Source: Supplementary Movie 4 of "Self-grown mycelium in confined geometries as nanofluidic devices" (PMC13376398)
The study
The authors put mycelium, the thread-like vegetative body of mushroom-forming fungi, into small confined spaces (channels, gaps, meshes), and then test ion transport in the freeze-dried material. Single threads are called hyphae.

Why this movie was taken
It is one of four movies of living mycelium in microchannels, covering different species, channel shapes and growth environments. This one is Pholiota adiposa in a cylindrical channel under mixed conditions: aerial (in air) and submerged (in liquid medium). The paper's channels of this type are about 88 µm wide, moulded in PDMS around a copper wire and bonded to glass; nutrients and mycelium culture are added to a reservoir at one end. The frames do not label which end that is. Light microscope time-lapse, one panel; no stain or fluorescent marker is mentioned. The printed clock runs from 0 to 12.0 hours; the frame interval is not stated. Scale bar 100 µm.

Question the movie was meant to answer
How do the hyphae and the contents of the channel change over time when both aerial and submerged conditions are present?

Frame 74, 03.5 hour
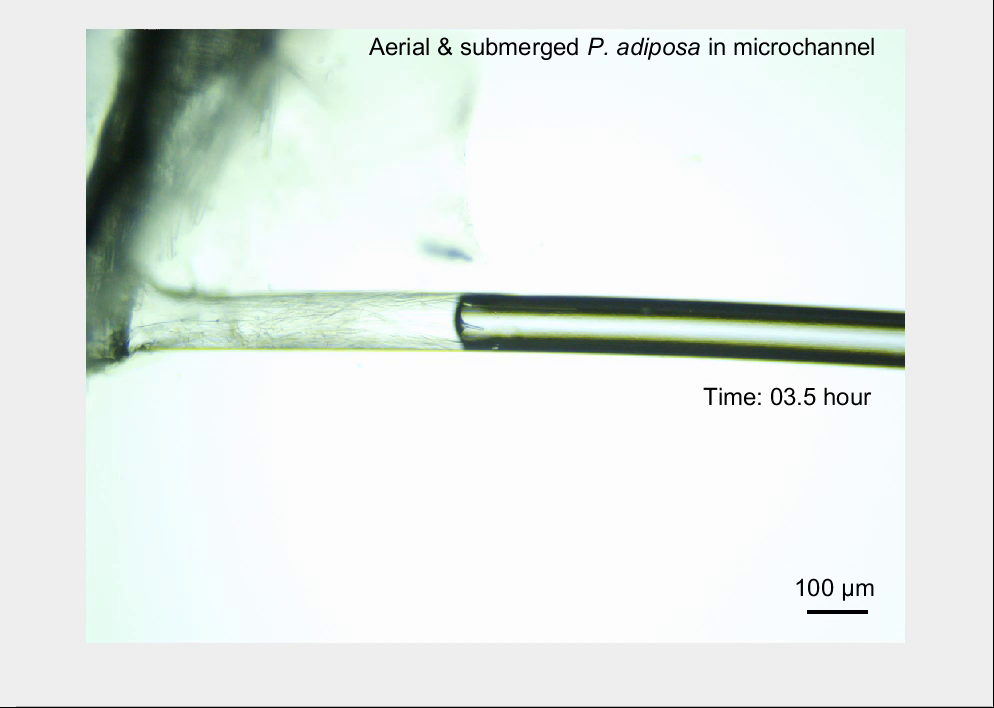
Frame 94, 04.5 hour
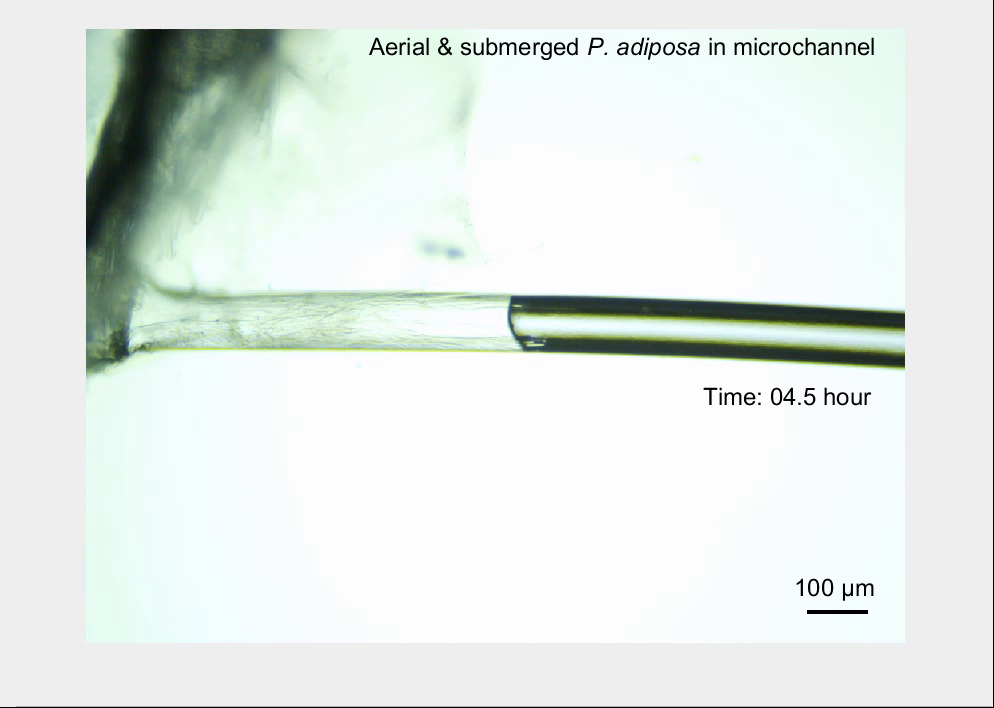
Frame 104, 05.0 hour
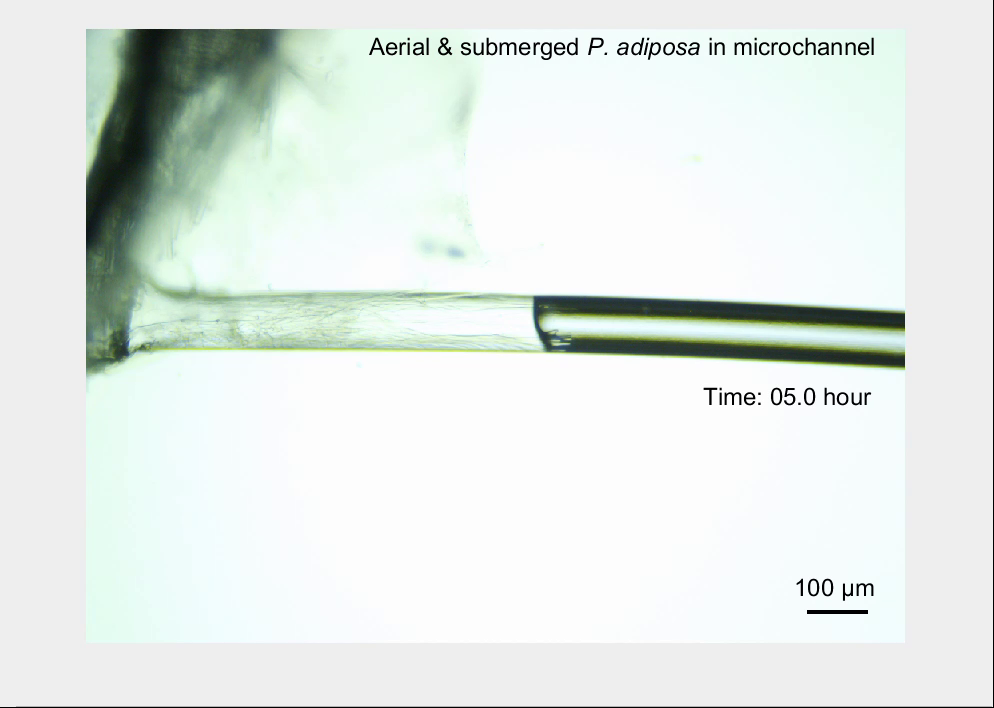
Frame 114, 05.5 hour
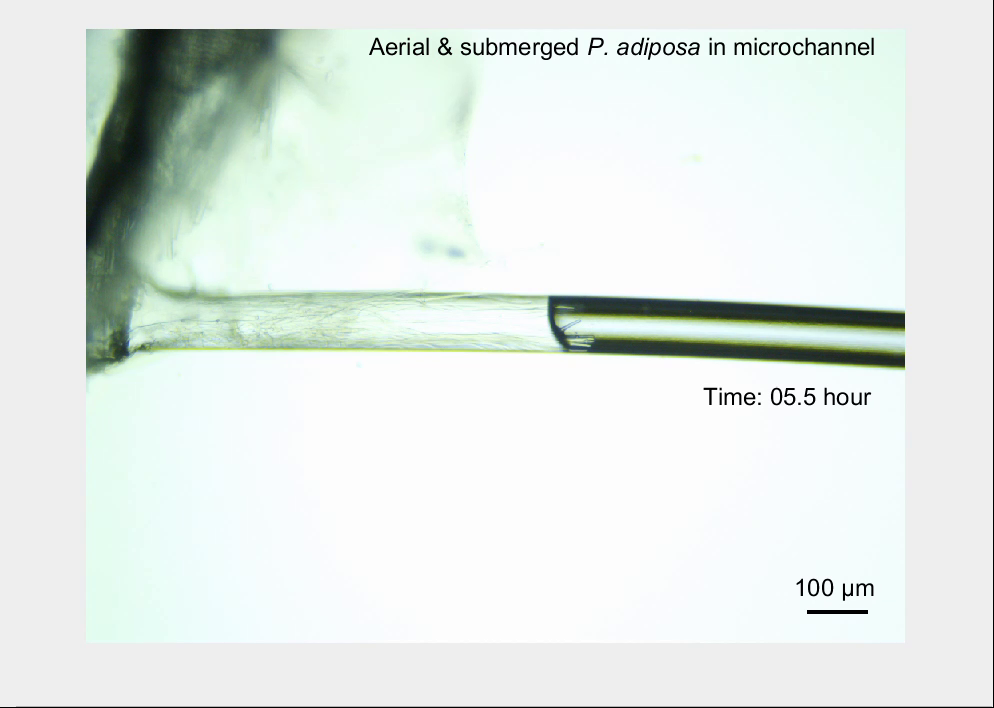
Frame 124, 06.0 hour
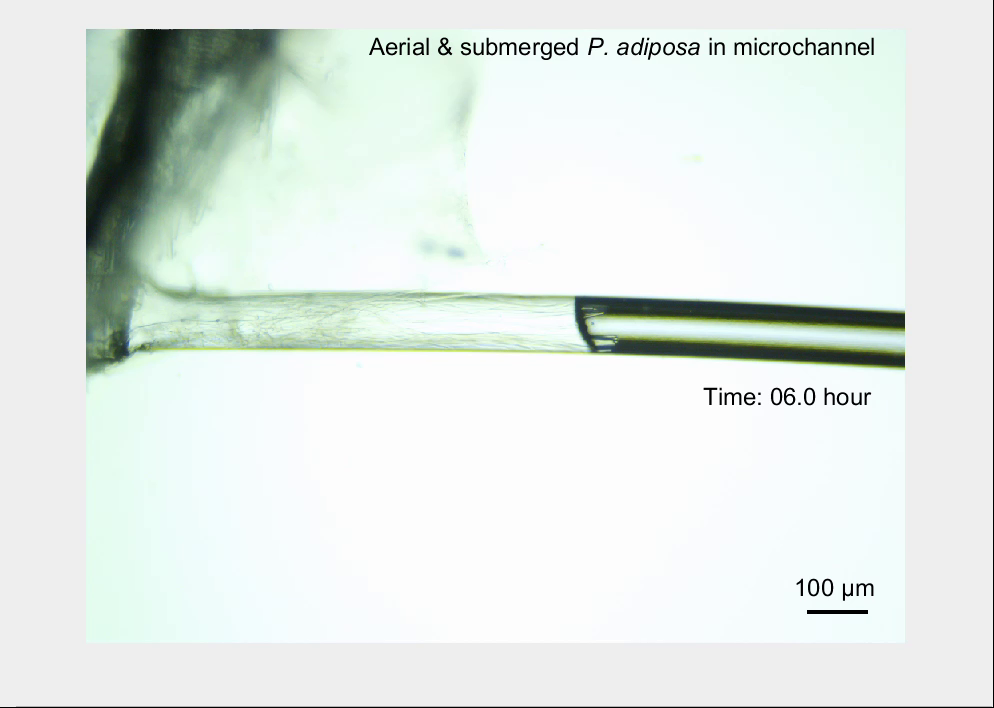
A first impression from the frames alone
Medium locks to the pace of the aerial hyphal tips for about 6.5 h. Seen: before thread groups emerge at both walls, the liquid creeps and accelerates (no movement at first, then up to about 55 µm in an hour). From about 4.0 to 10.5 h it averages close to 80 µm per hour, nearly the tip pace, and exposed threads stay a few tens of micrometres long although the two fronts take turns leading. The tip front also roughly follows the tilted meniscus. Inference: this suggests feedback rather than two unrelated rates. Newly grown hyphae or the wall beside them could offer a wettable path that the medium fills, so the biological growth rate would set the filling rate. Alternatively, tips may grow only as far as a limited distance from liquid allows. The notes call this probable coupling but leave coincidence open. The 11-12 h decoupling shows that tips can continue without the liquid, so any dependence is more likely of liquid on hyphae than the reverse, at least over an hour.

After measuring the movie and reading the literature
Liquid keeps pace with fungal threads, cause unproven
In one film of one hair-thin channel, the edge of the liquid advanced for six and a half hours at almost the same average speed as the fungal threads poking out just ahead of it, then nearly stopped while the threads grew on; the film cannot show whether the fungus pulls the liquid along.

When a fungus grows from liquid into air inside a narrow tube, does the liquid come with it? In the one channel filmed, it does for a while; why is untested. No other movie has a moving meniscus (0 of 3), so there is no replicate and no fungus-free control, and growth was never arrested.

The file is 25 real images half an hour apart, each repeated, so timing is coarse. I straightened the channel and tracked the meniscus and leading threads. The liquid was still for half an hour, then crept 10, 41, 48 and 75 µm in successive hours. From 4.0 to 10.5 h it averaged 78 µm/h while lower-wall tips averaged 82 µm/h; exposed threads there were 39-69 µm long. In the last hour the meniscus moved only 17 µm, while in 11.0-11.5 h tips went on at roughly 72-98 µm/h. The reader's numbers hold, but tips led in 14 of 14 images at the lower wall; the fronts did not trade places. Tips were steady (SD 4.7 µm/h), the liquid jerky (SD 17).

Is it feedback? The tests I could run do not show it. A long exposed thread is not followed by a larger liquid step (p=0.73). Exposed length drifted upward and was no steadier than shuffled steps give (p=0.07-0.14). An apparent half-hour lead of liquid over tips vanished with automatic tracking. The liquid moved, and tilted, before growing threads were exposed there. With 13 intervals these tests are weak either way.

Some observations do favour a fungal role. Free capillary filling would be about a million times faster, so the front is held near balance and something slow releases it. Small cusps at crossing threads, and a stronger skew toward the side where threads lead, fit hyphae making the wall wettable, though tilt and tip asymmetry correlate only weakly. New hyphal volume is too small to push the liquid. The late stall shows only that tips can outrun the liquid briefly. The meniscus then became more concave (apparent angle falling to 22°), suggesting a supply or suction limit; that is inference.

The paper cites the movie only as mixed growth and leaves it out of its growth-rate plot. The nearest work I opened measures hyphal and liquid fronts in a channel filled only when hyphae grow there (PMC13637486); an earlier study saw hyphae entering air-filled chips shortly followed by water films (PMC8292388). What is left as new is a faster-sampled speed match and separation in one channel. Growth arrest, and menisci in channels without fungus, would decide the cause.

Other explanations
1. Unrelated slow filling (reservoir pressure, evaporation/condensation balance, gas leaving through PDMS), with the speed match a coincidence. About 35%. For: liquid moves first, jerky steps, no step-by-step coupling, one channel only. Against: match within about 5% after an acceleration, and the cusps and lower-edge skew near threads. The paper draws the far end as open to air (Supp. Fig. 15), which argues against trapped gas but was not checked for this device.
2. Tips limited by the liquid: growth is fast only within reach of medium. About 12% as the main cause. For: these tips (82 µm/h) run near the paper's submerged rate (99 µm/h) and far above its aerial rate (18 µm/h). A lag in which tip steps follow meniscus steps by 0.5 h (r=0.77-0.83 with hand-read tips; p=0.007-0.01 allowing for five lags) is not robust: r=0.11-0.17 with automatic tips, 0.34 at the upper wall, and 0.56-0.66 without the single 7.0-7.5 h jump. Against: in 11.0-11.5 h tips continue at 72-98 µm/h about 100 µm ahead of a nearly stationary liquid.
3. Liquid displaced by new hyphal volume. About 3%. The front needs 4.9e5 µm³/h; 170 hyphae (the paper's upper estimate) of 3-4 µm diameter supply 1.0-1.8e5 µm³/h, 20-36% at best. Diameter is assumed.
4. Artefact (drift, splicing, clock). Below 5%. Channel walls stay fixed and frame changes come at regular steps.

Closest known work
Nearest: PMC13637486 (opened; Pythium ultimum, 2026): measures hyphal and liquid fronts in an air-filled PDMS channel where liquid is drawn in only when hyphae grow there. Same: the two fronts and hypha-dependent filling. Differs: oomycete, daily imaging, patchy liquid; it calls the mechanism unclear.
PMC8292388 (opened; soil chips, 2021): hyphae were commonly first to enter air-filled channels, shortly followed by water films, and raised pore wetting. Same: hyphae lead and water follows in PDMS/glass channels. Differs: days-long sampling, soil communities, thin channels, no matched speed of one meniscus.
Left as new: half-hourly matched mean speeds and one late separation, for one meniscus and one basidiomycete species.
PMC5467244 (abstract only): mycelia transfer water into dry habitats. PMC5445765 (abstract only): hydrophobin films can make hydrophobic surfaces wettable; a possible mechanism, untested here. PMC7481688 (title and abstract only): single-hypha growth in a microfluidic device.

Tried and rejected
Gap predicts next meniscus step: no (p=0.73 and 0.57). Gap steadier than shuffled steps: not significant (p=0.14, 0.07). Restoring autocorrelation: none. Liquid leads tips by half an hour: seen with hand-read tips, lost with automatic tips and at the upper wall. Tilt follows tip asymmetry: weak. Automatic tip tracking by difference from frame 9 failed at the lower wall after 9.5 h and was replaced by gradient tracking plus eye reading. Bright streaks by the threads as proof of liquid films: rejected, since Movie 2 shows similar bright threads over dark walls.

